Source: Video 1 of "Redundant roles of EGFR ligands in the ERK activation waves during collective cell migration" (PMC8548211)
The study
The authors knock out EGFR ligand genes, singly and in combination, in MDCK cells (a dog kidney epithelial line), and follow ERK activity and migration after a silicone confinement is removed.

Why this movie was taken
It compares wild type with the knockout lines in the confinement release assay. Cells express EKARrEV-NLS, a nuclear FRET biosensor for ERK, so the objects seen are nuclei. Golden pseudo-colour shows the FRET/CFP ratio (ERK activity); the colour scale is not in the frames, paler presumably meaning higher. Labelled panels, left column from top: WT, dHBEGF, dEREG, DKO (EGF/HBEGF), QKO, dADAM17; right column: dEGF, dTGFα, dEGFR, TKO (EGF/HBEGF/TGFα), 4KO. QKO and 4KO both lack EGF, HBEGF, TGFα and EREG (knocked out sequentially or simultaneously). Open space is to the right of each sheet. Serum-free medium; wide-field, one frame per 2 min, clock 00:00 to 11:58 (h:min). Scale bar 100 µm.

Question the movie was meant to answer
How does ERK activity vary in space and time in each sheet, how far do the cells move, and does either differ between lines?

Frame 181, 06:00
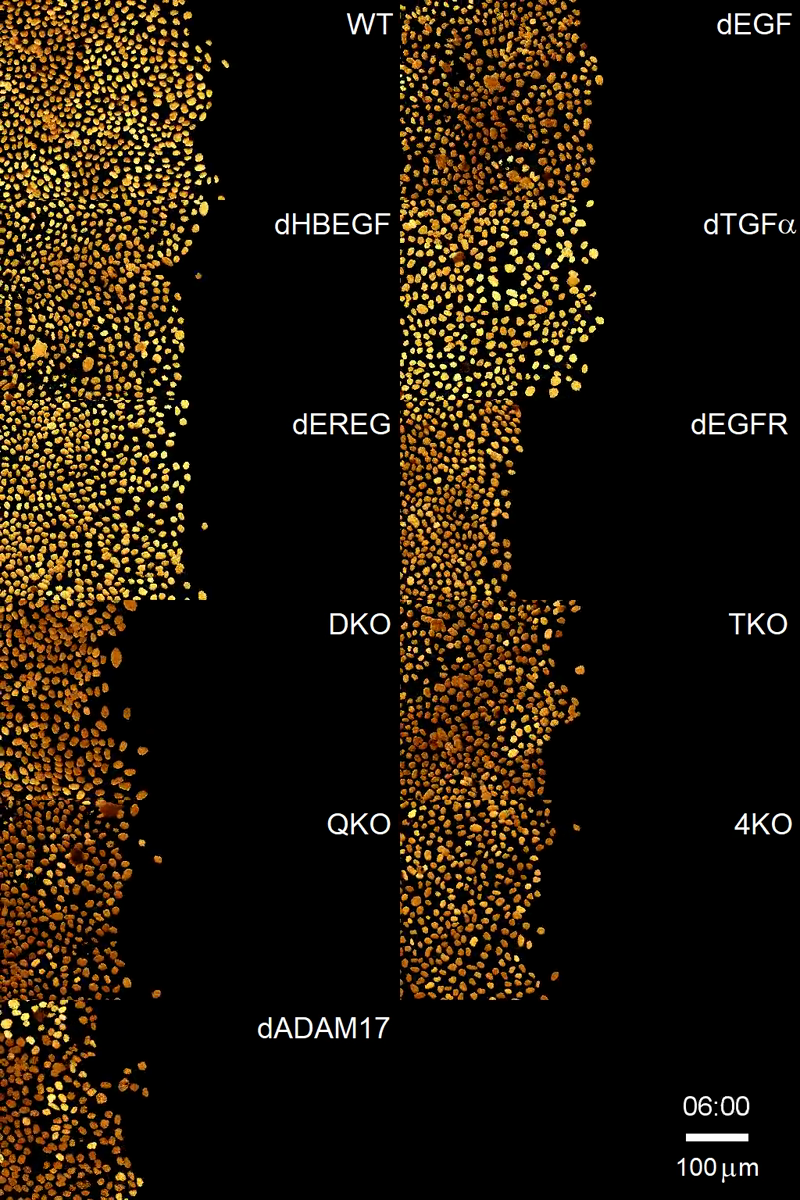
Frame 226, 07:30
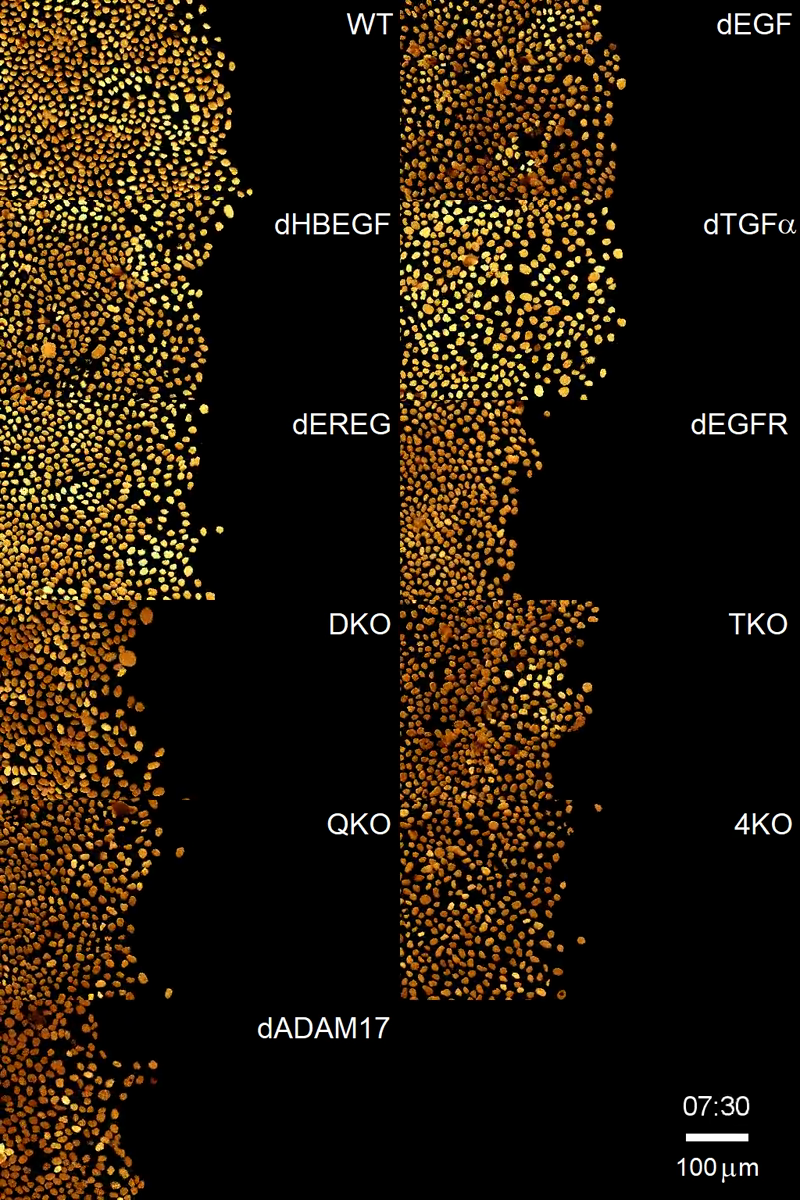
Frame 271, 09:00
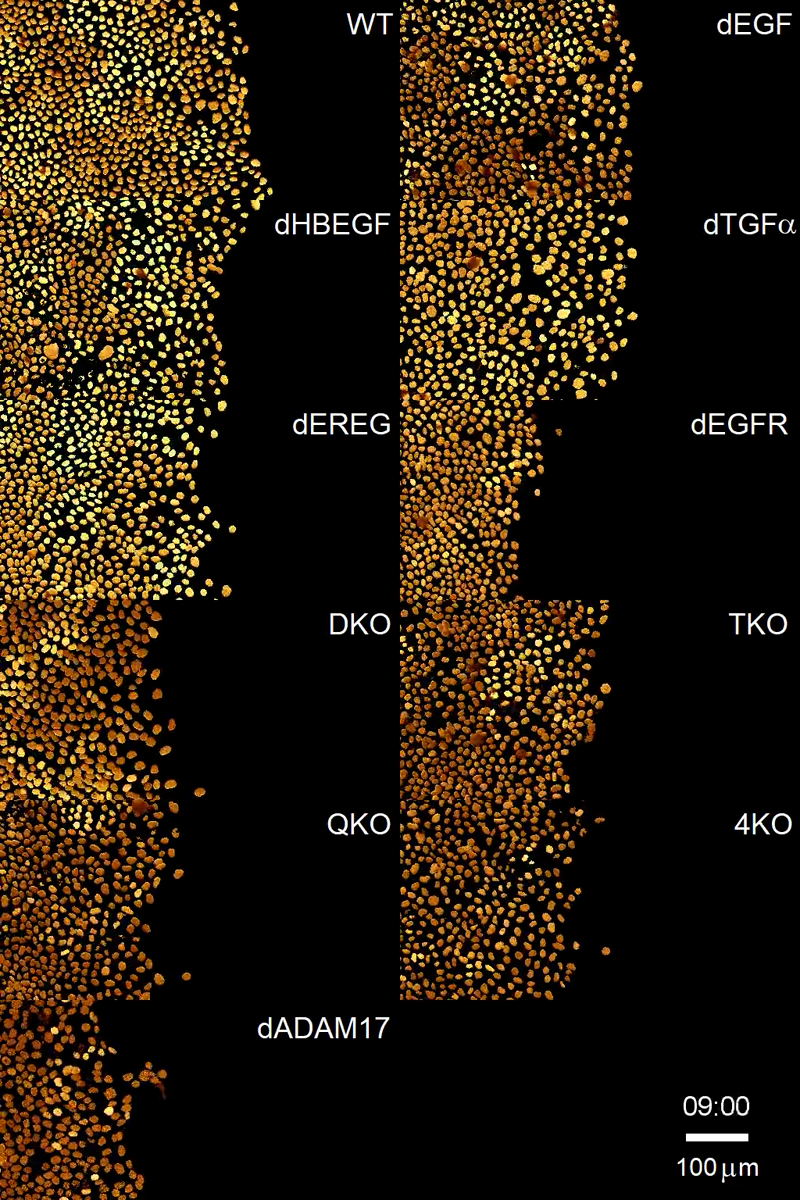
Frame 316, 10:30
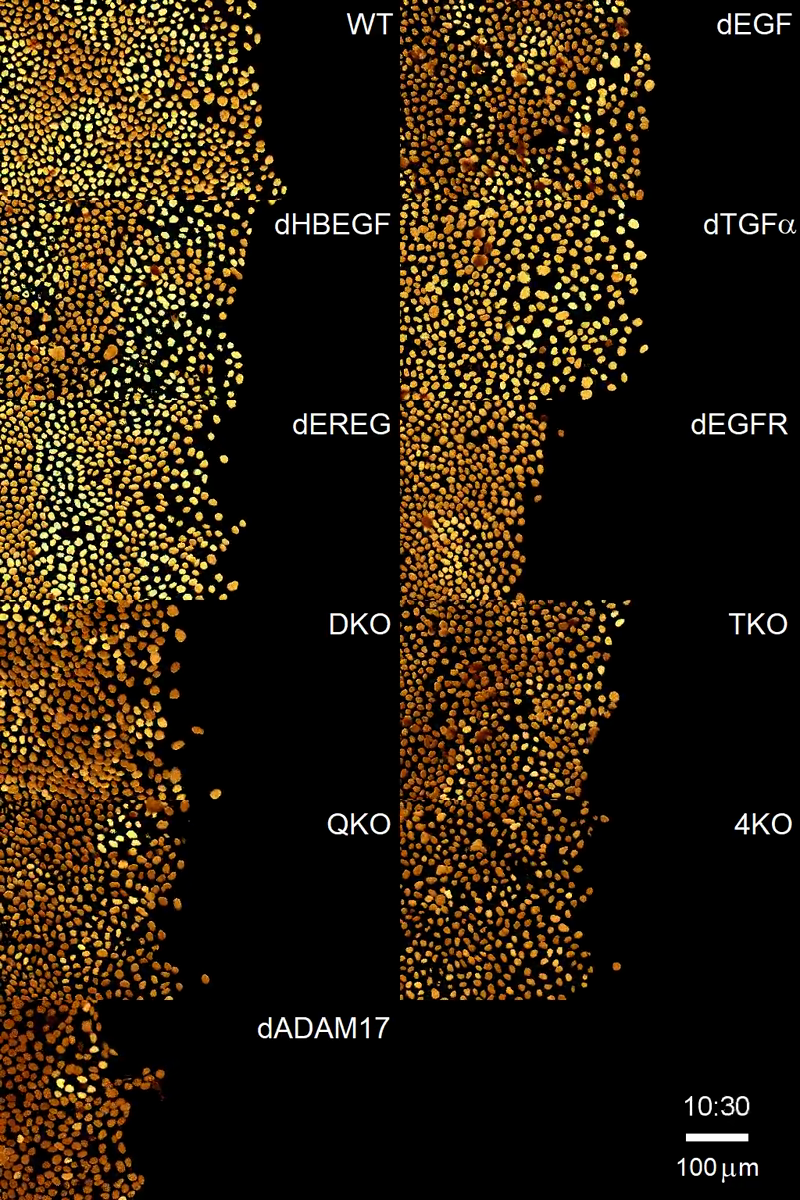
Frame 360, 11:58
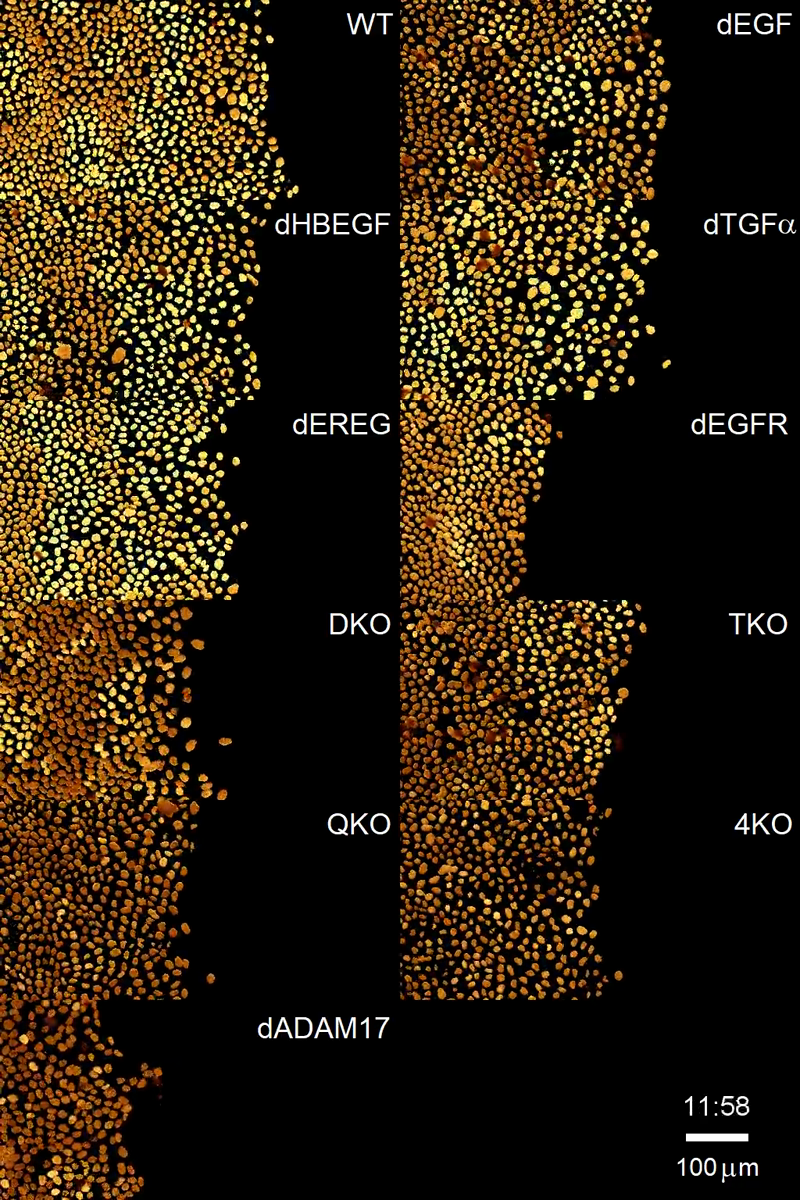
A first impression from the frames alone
EGFR-knockout cells still pass ERK activity inward, slowly and repeatedly, while barely moving. Frames: groups near the margin rise near 08:02, 09:06 and 11:06, and deeper cells are higher 30-50 min later. A paler zone sits in the dense rear from about 10:14 to the end. The margin gains little over this period. Established: the standard MDCK relay needs EGFR and ligand shedding. Inference: a second carrier (another ErbB receptor, stretch to ERK, Met or FGFR) or some cells with residual EGFR. A low-ratio nucleus stays near the same area from about 07:10, so a dying cell could be a local source instead.

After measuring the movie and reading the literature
Weak ERK waves persist without the EGF receptor
In one filmed kidney cell sheet lacking the EGF receptor, patches of ERK activity still start near the free edge and travel inward several times, a weak leftover wave that the authors themselves mention and tentatively put down to neuregulin acting on related receptors.

First the limits: this is one dEGFR field of one clone, in no other opened movie, and no test of the carrier (inhibitor, EGFR stain, NRG1 loss in dEGFR) can be run on it.

In a released MDCK sheet, ERK activity normally travels from edge to followers, carried by shed ligand and EGFR. The first reader saw inward-moving patches in the EGFR knockout after 8 h. They are there. Three of three named episodes begin near the margin, at about 07:50-08:02, 08:54-09:06 and 10:58-11:14, and move rearward. Inward correlation beats outward in 8 of 8 strips along the edge. Pooled over 216 nuclei it is 0.32, against a shuffled maximum of 0.028; WT gives 0.55, QKO 0.32, 4KO 0.22, dADAM17 0.07. Weaker inward lag is already present at 3-6 h.

Two words need trimming. 'Slowly': 2.1 µm/min [1.8-2.7] is below WT (2.8), but overlaps dEREG and 4KO. 'Barely moving': the front gains 21 µm at 8-12 h, half of WT, after about 140 µm earlier.

Nuclei also step forward with their ERK pulses in 193 of 216 dEGFR cells, median r 0.42, against 0.74 in WT. A centroid that ignores brightness gives 0.46. Whether this movement drives the wave or follows it is untested, and 4KO does the same.

Results against my reading: I had supposed that averaging along the margin hid these waves from the authors' count. It does not; dEGFR keeps more signal on averaging (0.57) than WT (0.38). The late rise is not special either, since WT, QKO and 4KO rise too. The dADAM17 lag is weak but not zero. The paper counts fewer waves in dEGFR than 4KO, whereas my score is slightly higher; with one field each I cannot settle that.

The paper already reports the finding. It says weaker waves persisted in QKO, 4KO and dEGFR, cites this video, and proposes neuregulin through ErbB3/ErbB4. NRG1 is the one neuregulin detected by RNA-seq, but its loss in 4KO arrested growth, so the idea stayed untested. The dADAM17 panel fits a shed ligand, yet those cells contract poorly, independently of EGFR, so a mechanical carrier is not excluded. Residual EGFR is unlikely in a clone with sequenced frame-shifts, and a dying-cell source is unlikely because patches start at the margin side (by eye).

A pan-ErbB inhibitor on several dEGFR clones, scored by strip, would decide. Verdict: real, already reported, carrier open.

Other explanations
1. Mechanical relay by a non-ErbB route, about 27%. For: in 193 of 216 dEGFR nuclei, ERK and forward velocity correlate positively after removing panel-wide motion (median r 0.42; WT 0.74, 361 of 366). Against: this may be only a consequence of ERK, and cause was not tested; dADAM17 is also positive in 83 of 127 (median 0.12).
2. Residual or truncated EGFR or unedited cells, about 12%. For: lesion in exon 19; I saw no EGFR protein test. Against: single-cell clone, frame-shift in both alleles by sequencing; waves in 8 of 8 strips.
3. Met/HGF or FGFR, about 8%: untested in anything I opened.
4. Dying cell as a local source, about 2%: judged by eye only. In the 3 named episodes patches start on the margin side and move toward the side of the dark nucleus. The 300-308 patch, mid-depth and nearer to it, is the least clear.
5. Display or focus artefact, about 1%: shuffle null, G/R proxy and weak dADAM17 score argue against. A non-phosphorylatable sensor control is not available.

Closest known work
PMC8548211 (source, opened): same cells, same movie, same statement that weak waves persist in dEGFR, same neuregulin idea. Left as new: only the strip-wise lag, the speed estimate, the time course and the ERK-velocity coupling in dEGFR, from one field.

PMC9573968 (review, opened at passages): waves require EGF signalling and ADAM17; cells move opposite to the wave in normal sheets, with stretch before and contraction after. The coupling is known for normal sheets; the passages read do not show it without EGFR.

PMC12377714 (opened at passages): MDCK waves and front-biased Ras/Rac; the passages returned show no EGFR-null test.

PMC11308913 (not opened): apoptosis-induced ERK waves in MCF10A.

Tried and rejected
Dropped after testing: my idea that averaging along the margin hides dEGFR waves. Averaging over the full width keeps 0.57 of the narrow-strip signal in dEGFR, more than WT (0.38), dEREG and 4KO (0.49), so it does not explain the low count in Fig 3C.

Dropped: late strengthening as special to dEGFR; WT, QKO and 4KO also rise.

Rejected: restriction to one half (8 of 8 strips); chance lag; brightness-only lag (G/R speed 1.9); nuclear displacement caused by brightness (mask-centroid control); EGFR-specific slowness (overlap with dEREG and 4KO); repeated frames in the dEGFR crop.

Not discriminating: single-cell peak rate, where dADAM17 peaks as often as dEGFR at 8-12 h or nearly so.

Against the paper's ranking: its Fig 3C has fewer dEGFR than 4KO waves, while my score is slightly higher in dEGFR (0.24 against 0.20 at 6-9 h, one field each); the measures differ and I cannot say which is typical.

